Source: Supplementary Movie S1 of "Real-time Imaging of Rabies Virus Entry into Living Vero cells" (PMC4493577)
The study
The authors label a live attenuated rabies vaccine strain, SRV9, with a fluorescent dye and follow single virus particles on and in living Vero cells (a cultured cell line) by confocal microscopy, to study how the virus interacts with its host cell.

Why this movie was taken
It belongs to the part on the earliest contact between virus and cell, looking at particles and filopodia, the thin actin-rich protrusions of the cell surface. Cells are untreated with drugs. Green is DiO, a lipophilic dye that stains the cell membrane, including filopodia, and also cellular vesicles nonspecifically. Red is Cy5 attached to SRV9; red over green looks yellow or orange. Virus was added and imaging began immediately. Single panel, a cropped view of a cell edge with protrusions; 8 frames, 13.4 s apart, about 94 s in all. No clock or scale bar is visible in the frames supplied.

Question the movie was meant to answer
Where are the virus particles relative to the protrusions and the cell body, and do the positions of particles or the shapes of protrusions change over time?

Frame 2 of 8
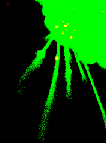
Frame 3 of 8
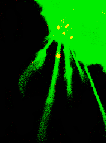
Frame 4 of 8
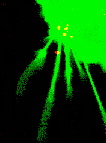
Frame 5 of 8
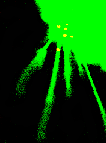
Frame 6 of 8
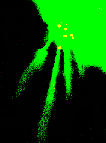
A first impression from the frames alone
Two virus clusters creep outward toward the filopodial base while the filopodial particle moves inward, so they converge there. From frames 2 to 6 the cluster nearest the long filopodium's base and the one behind it shift toward the base in small, mostly same-sign steps, adding up to roughly one shaft width. The nearer cluster shifts outward again in frame 8. Over the same time the filopodial particle moves inward, and the two end almost touching. The cluster farthest toward the club-shaped filopodium's side stays or moves slightly inward, and the one on the opposite side barely moves, so this is not a simple shift of the whole field. The notes treated the cluster shifts as small and undirected. Known biology: filopodial and cortical actin move inward, so outward drift of virus needs another cause. Candidates are forward flow of membrane with the advancing cell margin, microtubule-based motion of virus already inside, or a common collection site such as a clathrin-rich zone or flow-convergence zone at the base. This is inference; changing cluster outlines or focus could bias the centres.

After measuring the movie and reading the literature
Virus "convergence" is mainly one particle moving inward
In one movie of one cell, a single rabies vaccine particle slides down a cell finger to the cell body, as the authors reported; 2 of 4 clusters already there shift outward by about a micron or less for part of the movie and the other 2 shift inward, so a common convergence on the base of the finger is not shown.

What cannot be tested comes first: there are no unsaturated data, no actin, clathrin or microtubule marker, and no continuous record for this scene. Everything below concerns one cell, four body clusters and one particle.

The inward particle is clear. It moves inward in 7 of 7 intervals, and its distance to the nearest cluster falls from 26.9 to 3.0 px. This is the authors' finding. Its speed, about 1.4 um/min from the figure's times and scale bar, suits actin retrograde flow, but flow was not imaged.

The outward creep is partly there. Between frames 2 and 6, 2 of 4 clusters move outward by 2.6 and 3.75 px, in every interval, and 2 of 4 move inward. The outward pair exceeds centroid noise, and random signs would give such a pair in only 2.2% of runs. That speaks against calling it jitter. By size, random steps give it in 7% of runs.

Convergence is where the claim fails. The near cluster was 3.1 px further out in frame 1, so it has no net outward movement from frame 1 to 6. Most of the rear cluster's shift is one step, when two touching spots separate and one stays. One inward cluster is as consistent in sign as the outward two. The near cluster does come closer to a fixed point, but the base notches also move outward, by 4 and 1 px, and relative to them it comes no closer by frame 6 or 8. Being carried with the margin is therefore a live rival for this one cluster. The particle supplies 81% of the gap closing from frame 2 and 93% from frame 1.

The figure changes how the movie is read. Fig 2D contains the same eight images, stamped 0 to 363 s at uneven intervals that are multiples of 13.4 s. The movie is a selection with gaps up to 134 s, so cluster identities are inferred, and speeds computed at 13.4 s per movie frame would be too high.

In S2, the only comparable movie opened, 3 of 3 base clusters drift net inward, one of them inconsistently, while two off-cell spots move about 1 px or less. The outward shift repeats in 0 of 1.

Slow drift of bound virus on the cell body, beside retrograde surfing, is already described for HPV-16 and reviewed as general. What is left is a sub-micron outward shift of one cluster in one cell, cause unknown. "Not real" here refers to the convergence of two clusters on the base, not to every pixel shift.

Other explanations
1. A (and perhaps B) carried forward with the margin. For: A's +2.6 px over frames 2-6 equals the mean notch advance of 2.5 px. Against: C and D go inward, and saturated, widening green may exaggerate the advance. About 20%.
2. A shared collection zone. For: 4-of-4 outward steps in A and B; end contact of P with A; A nearer to a fixed base point. Against: C and D move away, S2 clusters go inward, no marker. About 7%.
3. Microtubule transport of internalised virus. For: same-sign steps. Against: about 0.8 um in 134 s (about 6 nm/s) is well below the paper's internal speeds (up to about 0.2 um/s); internalisation of A is untested. About 3%.
4. Focus change, saturation or swapped identity as the whole cause. For: B's split, unstable brightness, long gaps. Against: A's shift survives all thresholds and is smooth. About 5%.
Whole-field drift is rejected: clusters move in opposite directions.

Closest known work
PMC2518865 (opened in passages), nearest: HPV-16 on HeLa, retrograde filopodial transport at 2.2 +/- 0.8 um/min matching actin flow; on the cell body most particles immobile or slowly drifting. Same: surfing particle and slowly drifting body particles. Differs: other virus and cell, flow measured, outward motion seldom and under myosin II inhibition.
PMC2777510 (opened in passages): review; diffusion, drift and confinement are general features of virus on membranes.
PMC4493577 (source, opened): same scene, surfing only.
PMC12936205 (not opened, abstract opening only): outward receptor microclusters with actin waves in lymphocytes.
PMC4785137 (not opened, abstract opening only): review of filopodia and virus entry.
Left as new: at most a sub-micron outward shift of one well-followed cluster (A) in one cell, without a known cause.

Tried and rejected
Pure centroid noise was rejected for A and B, which corrects my first view that the clusters only jitter. Threshold artefact was rejected for A. Whole-field drift was rejected (opposite directions). Exact duplicate frames were rejected. Green registration was too coarse and region-dependent to use as a correction; the first attempt ended in a software error. S2 frame 13 was left out because the scene changes abruptly. S2c before frame 3 was dropped for doubtful identity. The A-D spread does fall from 7.1 to 6.3 px over frames 2-6, a small change in favour of gathering that cannot be separated from B's jump.

